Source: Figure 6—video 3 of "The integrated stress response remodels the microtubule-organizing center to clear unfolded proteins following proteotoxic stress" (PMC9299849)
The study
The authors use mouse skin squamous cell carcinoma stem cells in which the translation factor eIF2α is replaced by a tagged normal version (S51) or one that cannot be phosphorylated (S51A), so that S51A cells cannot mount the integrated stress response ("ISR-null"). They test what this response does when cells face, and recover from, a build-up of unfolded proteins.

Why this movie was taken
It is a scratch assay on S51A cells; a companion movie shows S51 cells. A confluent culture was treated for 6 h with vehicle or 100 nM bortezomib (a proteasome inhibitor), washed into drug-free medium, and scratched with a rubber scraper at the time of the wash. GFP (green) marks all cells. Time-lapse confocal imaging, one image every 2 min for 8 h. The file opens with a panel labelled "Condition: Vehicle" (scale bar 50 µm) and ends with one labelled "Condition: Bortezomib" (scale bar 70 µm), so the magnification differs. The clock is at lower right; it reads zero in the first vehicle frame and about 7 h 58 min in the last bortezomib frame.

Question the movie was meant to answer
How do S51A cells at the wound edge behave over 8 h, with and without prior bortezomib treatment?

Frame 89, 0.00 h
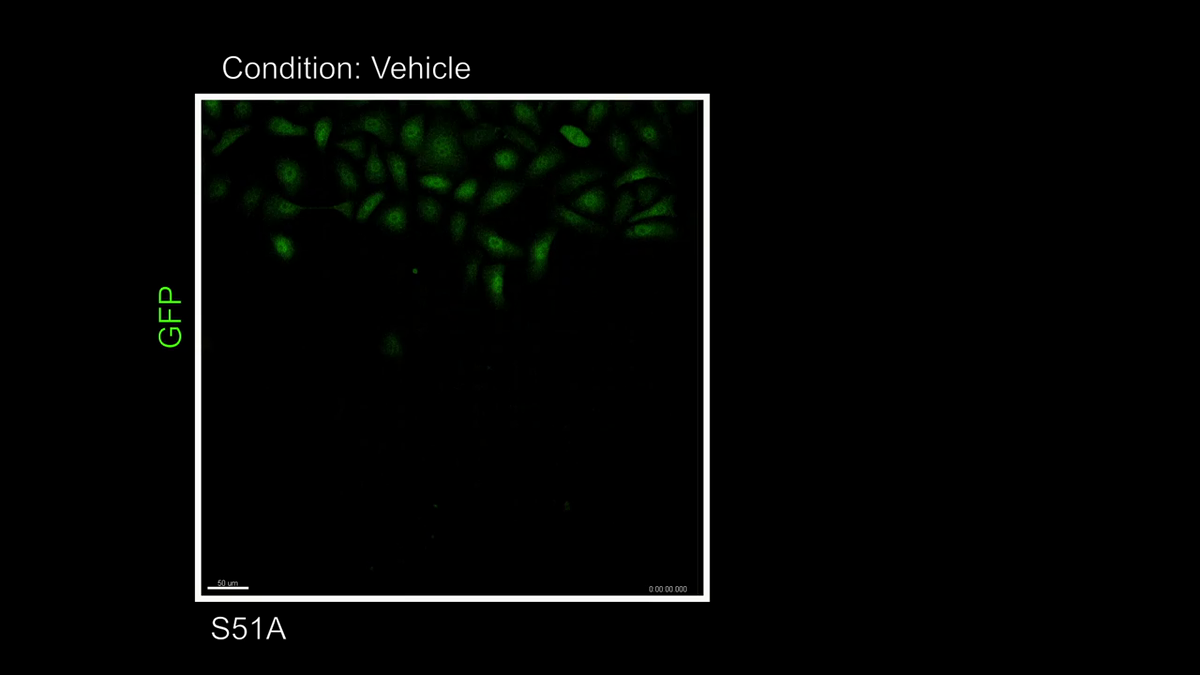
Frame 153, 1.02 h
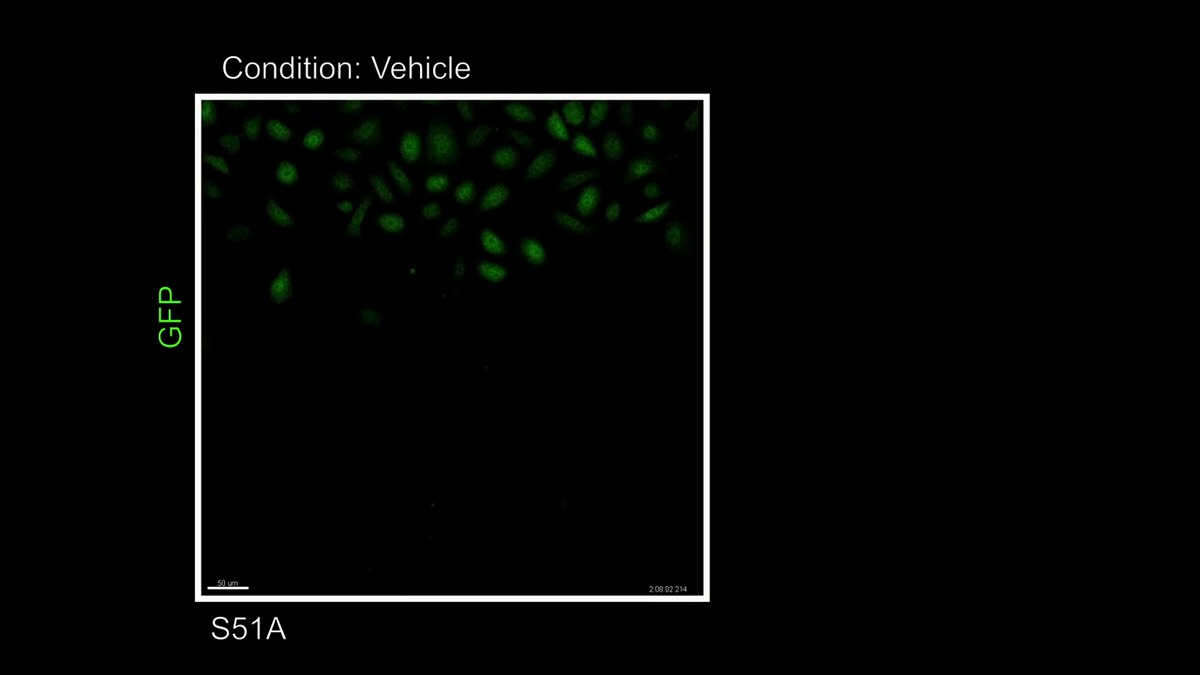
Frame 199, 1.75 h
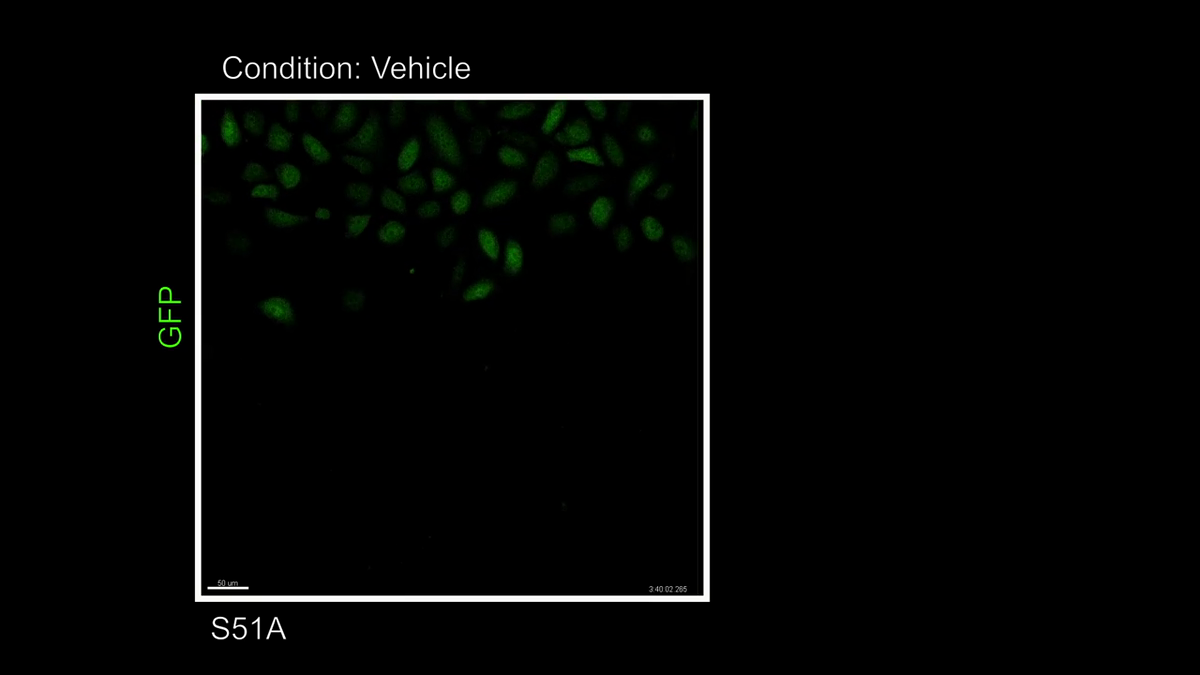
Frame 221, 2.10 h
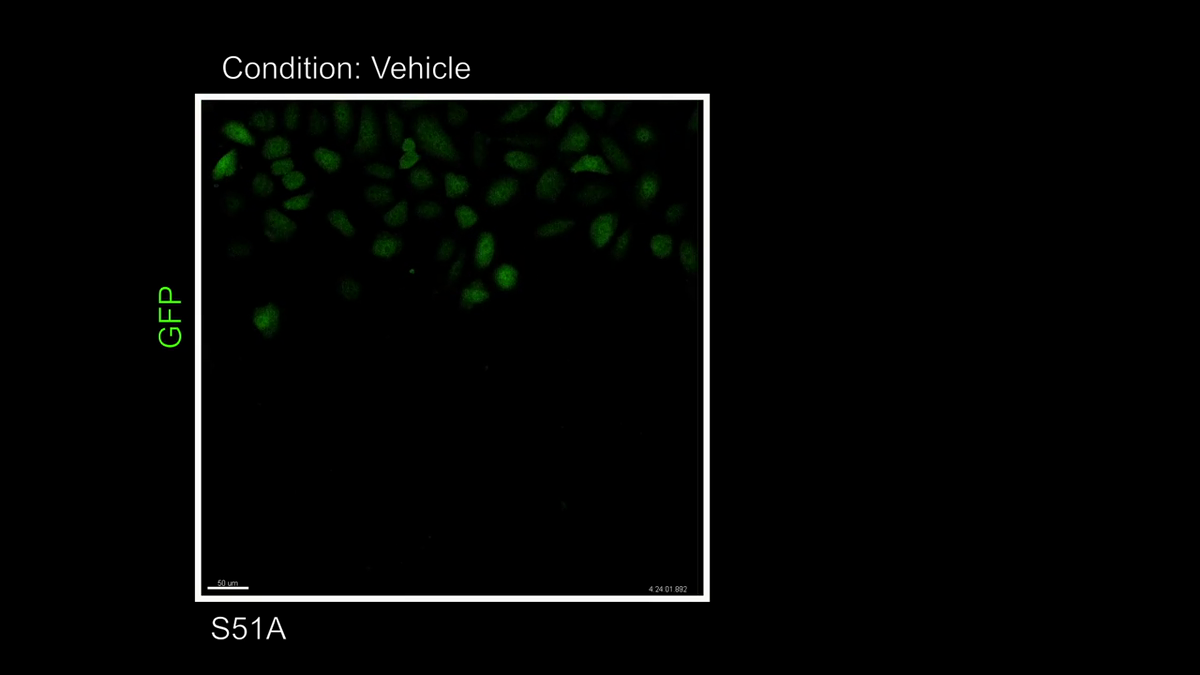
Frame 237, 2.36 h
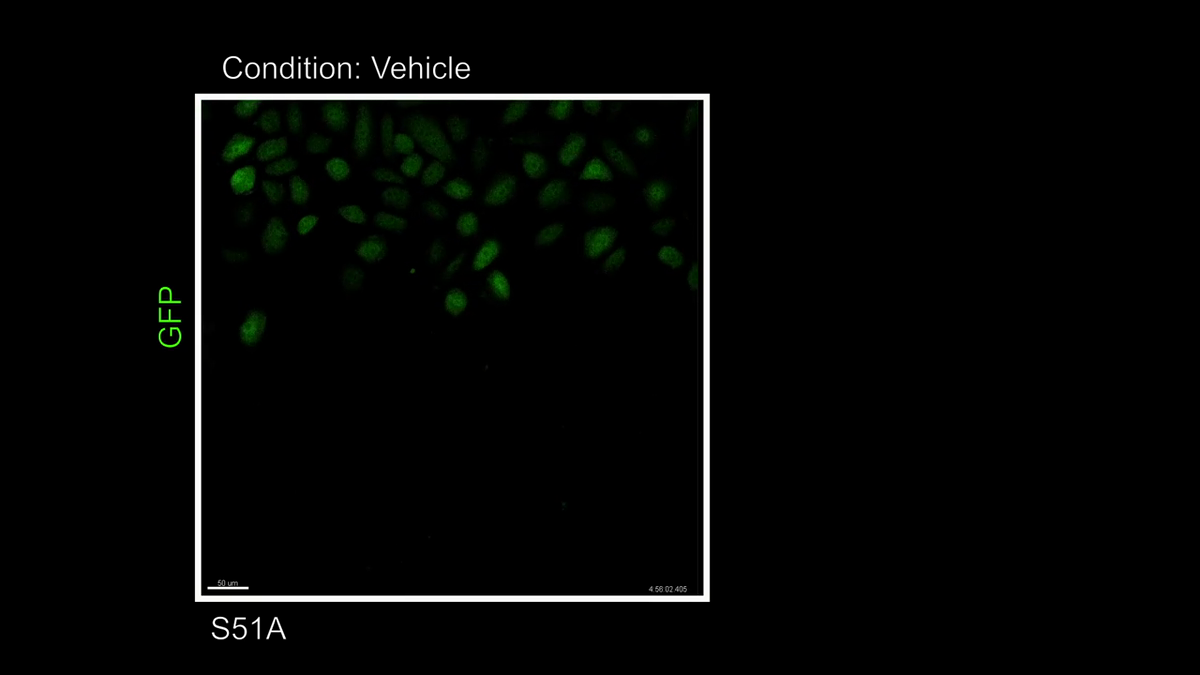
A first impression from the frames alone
A piece of cell separated by a broken tether moves back toward its apparent parent and disappears where the parent's new process reaches it. Seen: at time zero a thin strand joins a cell to a much smaller triangular piece. The strand is lost between about 42 and 64 min. The piece rounds up, stays GFP-bright, and from about 2 h 20 min to 3 h 40 min moves roughly 25 µm back toward the strand's owner, past its nearer neighbour. By about 3 h 48 min the owner has a tapered process reaching the piece's position. In the next sampled image, about 4 h 20 min, the separate piece is gone and the process is being drawn in. The notes treat strand failure and tail retraction as unrelated events. Inference: an anucleate fragment was re-fused or engulfed by its own cell, or a thread too thin to see survived and reeled it in. Any of these would mean a cell recovering lost cytoplasm after a scratch. Identity across gaps between images is moderately certain.

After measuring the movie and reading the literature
A cell takes back its torn-off piece
In one event in a scratched sheet of cancer cells, a piece that seems to lack a nucleus loses its visible link to a cell and, about two and a half hours later, moves back, empties into the same cell and is absorbed; whether an invisible thread had joined them all along is unknown.

This is one event in one of four scratch panels. The movie has no membrane or nuclear marker and clips dim pixels, so complete severance, membrane fusion and absence of a nucleus could not be tested.

At the start of the vehicle panel a wound-edge cell is drawn into a thin strand ending in a lump about 13 µm across. The lump shows no nucleolus. Most of 31 other objects averaged in the same way do, but several rounded ones do not, so it is probably, not certainly, without a nucleus. The strand gaps at 52 min and leaves no trace after about 70 min; both stumps taper and round off.

The first reader was unsure of identity between sampled images. At 2-min sampling the piece is never lost between frames 125 and 200. It rounds, elongates beside a neighbour, then moves about 33 µm towards its apparent parent, mostly after 2 h 20 min. The parent extends a process; they meet at 3 h 44 min, form one tapered arm, and the arm is withdrawn.

The fluorescence is the new evidence. The piece's signal was steady for over two hours, dipped just before visible contact, then lost 54% in one step. No fall beyond 28% occurred in 3,320 control steps. In fixed boxes, the parent side gained 2.7k as the piece lost 2.1k, and the total held within about 3% for nine frames. The parental gain alone is less decisive: 14 control steps were as large, the parent had risen by smaller steps before contact, and the total was lower a few frames earlier. Together the data favour renewed cytoplasmic continuity, about 82%. In the one engulfment available for comparison, in S51 cells, the body stayed compact and bright for over an hour; here nothing remains.

Whether the piece was ever wholly free stays open. A nanotube-thin thread could have survived unseen; line averages found none, but weakly. I put severance with self-fusion and a surviving thread at about 41% each. What moved the piece is unknown.

No second case was seen in the S51A bortezomib panel or the S51 movie. The cell was untreated S51A and nothing links the event to the ISR mutation. Figure 6C prints the strand without comment and the paper analyses only wound closure. The nearest opened account is fragment internalisation in a human embryo; migrating cells are known to shed cytoplasts. What remains new is a single likely recovery by a crawling epithelial cell. A membrane dye and photoconversion of such a piece would decide.

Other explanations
1. Engulfment, about 8%. For: a process reaches a rounded body. Against: in the S51 bortezomib panel one bright body taken up (1 comparison) stays compact and bright inside a cell for over an hour (by eye; the automatic peak readout in a check was unusable after frame 435). Here the piece dims to the process level in one frame and no body remains.
2. Flattening or loss of focus coinciding with contact, about 6%. For: dimming starts one or two frames before visible contact; optical sectioning unknown. Against: fixed-box total is held while signal moves into the parent; no control step falls as far.
3. Small nucleated cell, or piece of another cell, about 4%. For: 13 µm could hold a small nucleus; some rounded control cells also show no nucleolus; history before frame 89 unknown. Against: the process left after merging is a few µm wide without a nucleus-sized swelling, and no clear second nucleus appears.
4. Splice or tracking artefact, under 1%.

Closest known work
Nearest opened: PMC11092204, a review describing Hardarson 2002 (primary not opened): time-lapse of one human embryo in which fragments were internalised and their contents released into a blastomere's cytoplasm. Same: a fragment's contents return to a cell. Differs: embryo, no strand, no migration. Left as new: the same in a migrating somatic epithelial cell, with a visible strand first tying piece to parent.
PMC7265309 (opened): dendritic cells rupture into motile cytoplasts; no re-fusion in the passages returned.
PMC13419584 (opened): motile anuclear neutrophil cytoplasts; no rejoining in the passages returned.
PMC10167995, PMC7255869 (not opened, openings only): severed C. elegans axons fuse with their own distal fragment. Same: self-reconnection. Differs: neuron, laser cut.
PMC2645504 (not opened): model of cytofission. PMC13105407, PMC11383530 (not opened): tunnelling nanotubes, relevant to a hidden thread.

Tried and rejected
Splice, repeat and flicker checks: no artefact. Hidden-thread averaging: null but weak. Control drops and gains: the drop is outside all 3,320 steps; the gain is matched or exceeded in 14. Nucleolus control: weakened the anucleate claim, since some rounded cells also lack one. Fixed-threshold tracker lost the dimmed piece at frame 201, replaced by watershed and then by fixed boxes; the boxes pick up neighbour haze at 206-207. Scan for other pieces mostly returned dim cells, clock digits and bright bodies, so there is no event rate.

